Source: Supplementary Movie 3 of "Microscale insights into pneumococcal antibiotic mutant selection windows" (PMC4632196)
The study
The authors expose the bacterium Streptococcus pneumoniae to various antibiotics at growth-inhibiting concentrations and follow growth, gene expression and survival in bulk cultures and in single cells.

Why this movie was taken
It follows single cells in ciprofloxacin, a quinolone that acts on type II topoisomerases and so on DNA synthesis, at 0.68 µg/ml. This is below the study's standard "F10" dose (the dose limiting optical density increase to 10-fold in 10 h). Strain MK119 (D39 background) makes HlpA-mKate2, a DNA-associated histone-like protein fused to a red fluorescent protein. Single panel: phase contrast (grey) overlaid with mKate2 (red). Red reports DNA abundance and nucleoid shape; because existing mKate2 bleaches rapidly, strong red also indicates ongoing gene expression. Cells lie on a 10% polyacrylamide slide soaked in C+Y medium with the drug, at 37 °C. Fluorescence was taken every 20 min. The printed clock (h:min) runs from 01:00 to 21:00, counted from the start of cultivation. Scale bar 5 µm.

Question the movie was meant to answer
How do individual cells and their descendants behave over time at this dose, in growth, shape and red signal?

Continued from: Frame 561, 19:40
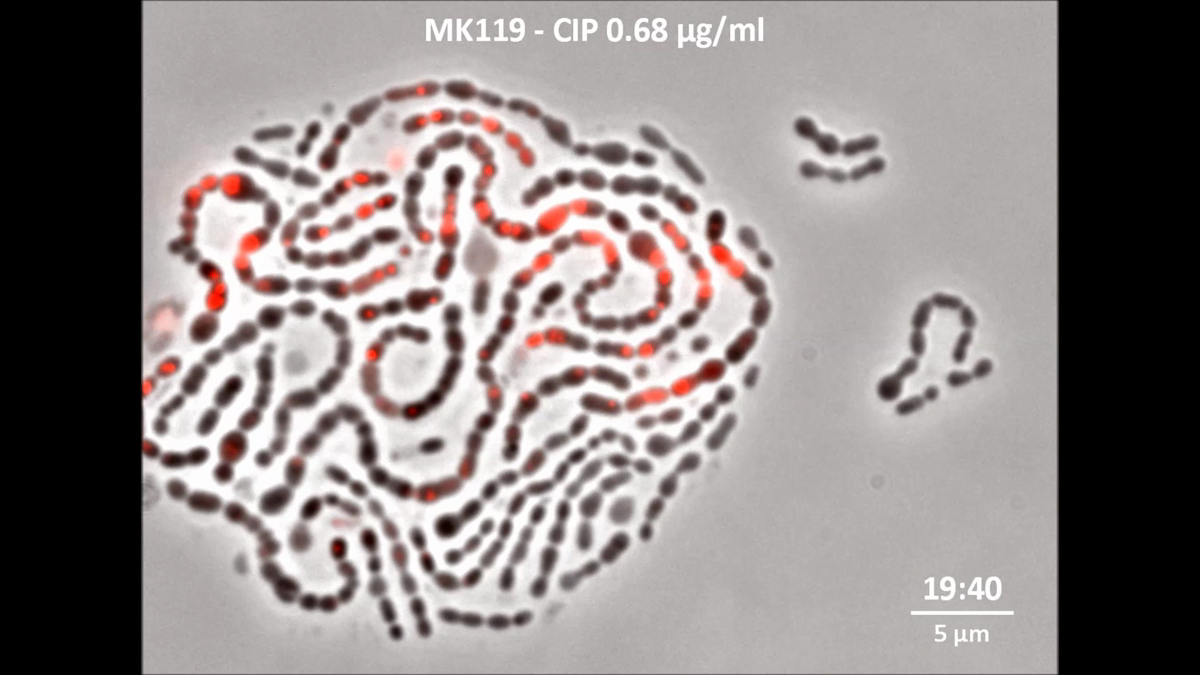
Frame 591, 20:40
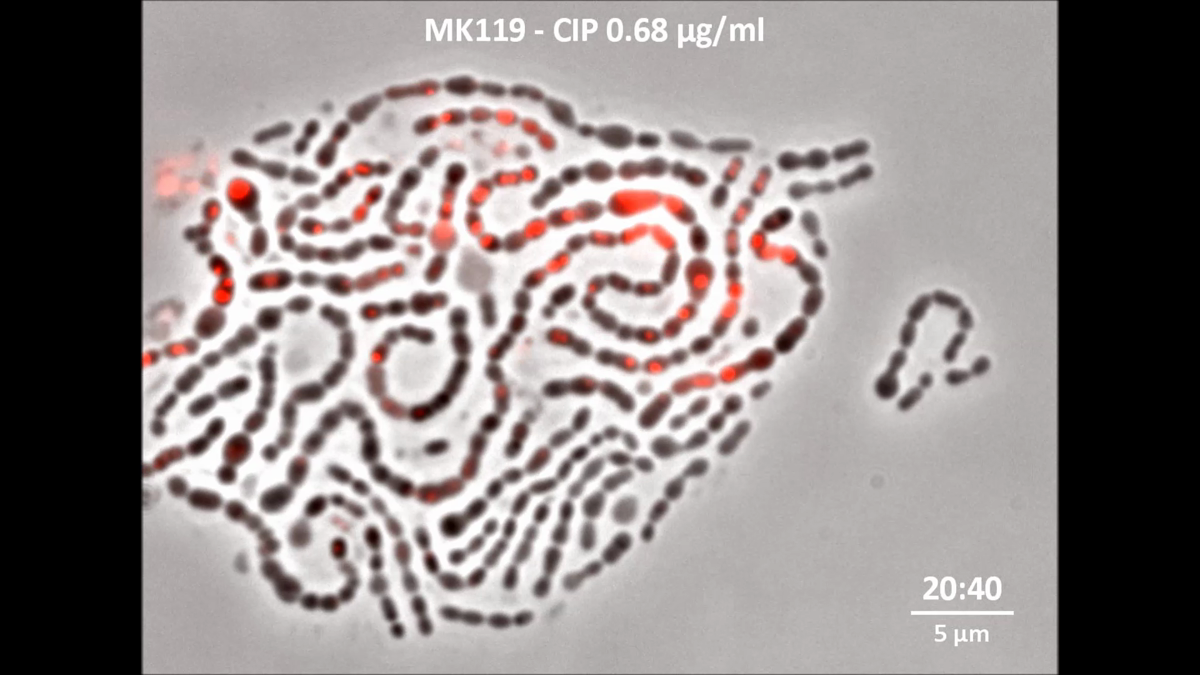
Lysis accelerates among the most strongly labelled cells while growth elsewhere still expands the colony. In the left marginal ring, the cells on either side of the round, swollen cell are lost by 20:40, leaving diffuse HlpA-mKate2 beyond the margin; the swollen cell survives, rounder and undivided. The labelled end of an interior chain is gone by 20:00. The upper hairpin's crown gives way after 20:20, leaving faintly labelled residue, so lysis fits better here than clean junction failure. Near the hairpin's base, one cell swells and its signal turns diffuse from 20:00, probably as its envelope weakens.

The spiralling chains still elongate with separate foci, so chromosome partitioning persists. Their broad bright cell enlarges without dividing, probably still synthesizing HlpA despite blocked segregation or septation. The outer slender chain grows to the margin, splits near its tip, and its pieces lie side by side after 20:20. The expanding colony now reaches the arrested uppermost group and turns its two chains, a passive change without visible growth.

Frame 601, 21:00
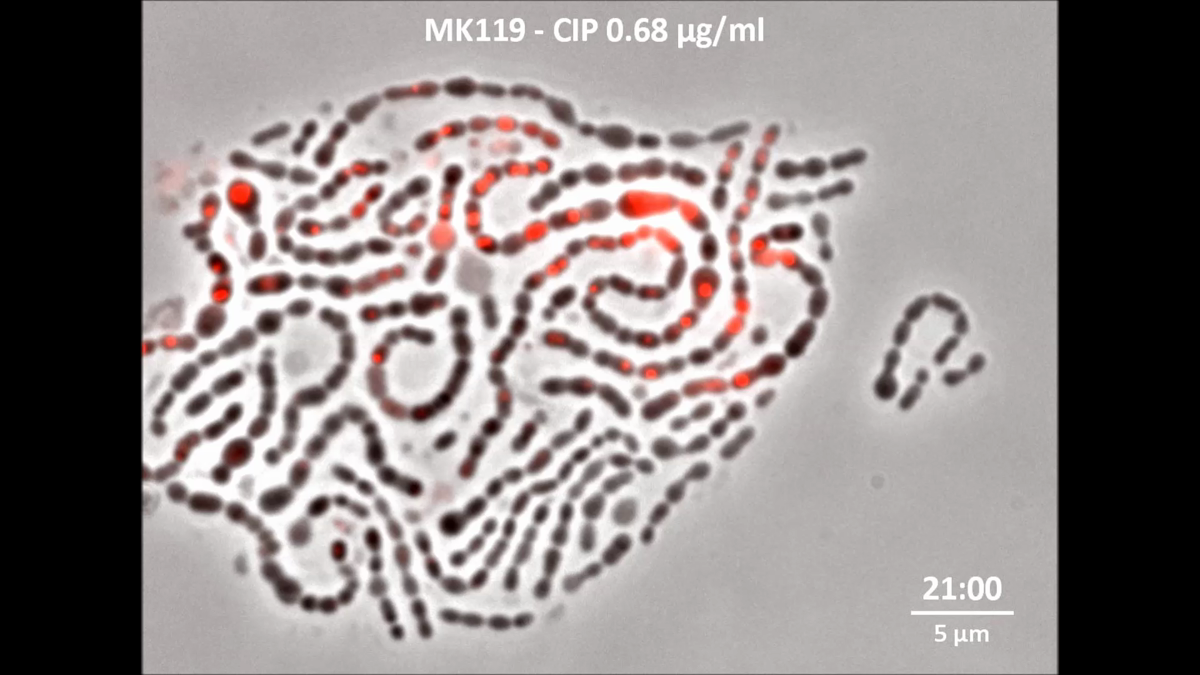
At the end of the record, death and growth still run side by side. In the U-shaped interior chain, one or a few cells at the outer bend, weakly labelled at 20:40, are gone by 21:00. They leave two free ends and a faint, diffuse HlpA-mKate2 patch in the gap, which fits lysis better than junction failure. These cells were neither swollen nor intensely labelled, so visible division delay is not the only route to death. The diffuse signal beyond the left margin keeps fading.

The slender outer chain, with separate nucleoids, slides past its broken-off piece and now protrudes beyond the margin, probably driven by growth farther back. The broad bright cell lengthens slightly but stays undivided, and the round marginal cell persists.

The isolated loop does not grow. One dose has thus yielded lasting arrest, renewed division, blocked division and lysis among these lineages; the movie cannot show whether the survivors carry mutations.

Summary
Pneumococci grow as chains of ovococci and must replicate and unlink their chromosomes before dividing. Ciprofloxacin poisons the topoisomerases that make this possible. At 01:00, four small groups look nearly normal and at first double in about an hour. From about 02:20 to 02:40 they diverge: two families slow, with patchy HlpA-mKate2 that suggests faulty segregation in one, while a neighbour grows fast until about 05:00. By 09:00 most cells have arrested and dimmed, which suggests declining synthesis, and lysis has begun (07:20) at the end of the one chain that still grows.

Renewed growth then comes mainly from two stretches of that chain. An elongated, bright cell divides by 09:40, and a second bright cell gives a growing loop from about 10:00. Their descendants carry separate nucleoids, so replication and segregation probably resumed in drug. From 10:00 the chains also part between intact cells, often at bends made by confined growth.

Recovery stays incomplete. Some descendants swell with strong signal without dividing, and lysis recurs even in recovering chains (12:00, 14:20) and becomes frequent from 18:40. At 21:00 growth, blocked division and death coexist, while the isolated looped group remains arrested after losing a cell.

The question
The movie answers the question clearly for behaviour, and only partly for mechanism. Descendants of the few starting cells follow at least four fates: lasting arrest with fading signal (isolated groups, 06:20 to 21:00), renewed division with bright, separate nucleoids (09:40 to 12:20 and later), enlargement with intense signal and blocked division (broad cells at 12:20 and 21:00), and lysis (07:20, 09:40, 12:00, 14:20, 18:40 to 21:00). Cells can change fate, since some enlarged cells divide and others lyse, and the broad segment of 12:20 constricts and fades before losing a cell by 18:40.

Bright signal marks active synthesis, but does not predict survival. Dim cells may be inactive or DNA-poor, and some of them lyse too. At the higher F10 dose, the study's companion recording of another strain shows arrest by about 07:00 and no regrowth to 21:00. That is consistent with the lower dose permitting recovery, but strain and chance also differ. With few founders, fate frequencies, viability and mutations remain unknown.

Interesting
1. Recovery arises from delayed, bright cells. This could reflect repair, adaptation or a topoisomerase mutation. General drug loss is less likely, because relatives stayed arrested, though they may have been irreversibly damaged. Confidence is high for the event and low for the cause. Recover progeny, retest their ciprofloxacin sensitivity, and sequence parC, parE and gyrA.

2. Several intensely labelled, enlarged cells lyse, while others divide or persist, and some small dim cells lyse too. Unresolved DNA damage may end in autolysis; repeated illumination could contribute. Confidence is high that cells are lost with leakage of signal and low for the trigger. Compare a lytA mutant, add a membrane-integrity dye, and vary light exposure.

3. Confined chains often part at sharp bends between intact cells. Growth stress may help hydrolases split septal wall, dispersing survivors. But LytB separates daughter cells anyway (PMC4633669), and drug-free cells of another strain in this study separate into short chains without such bends. Confidence is high for breakage and low for a mechanical cause. Compare a lytB mutant, drug-free colonies of this strain and softer gels, relating breakage to curvature at shorter intervals.

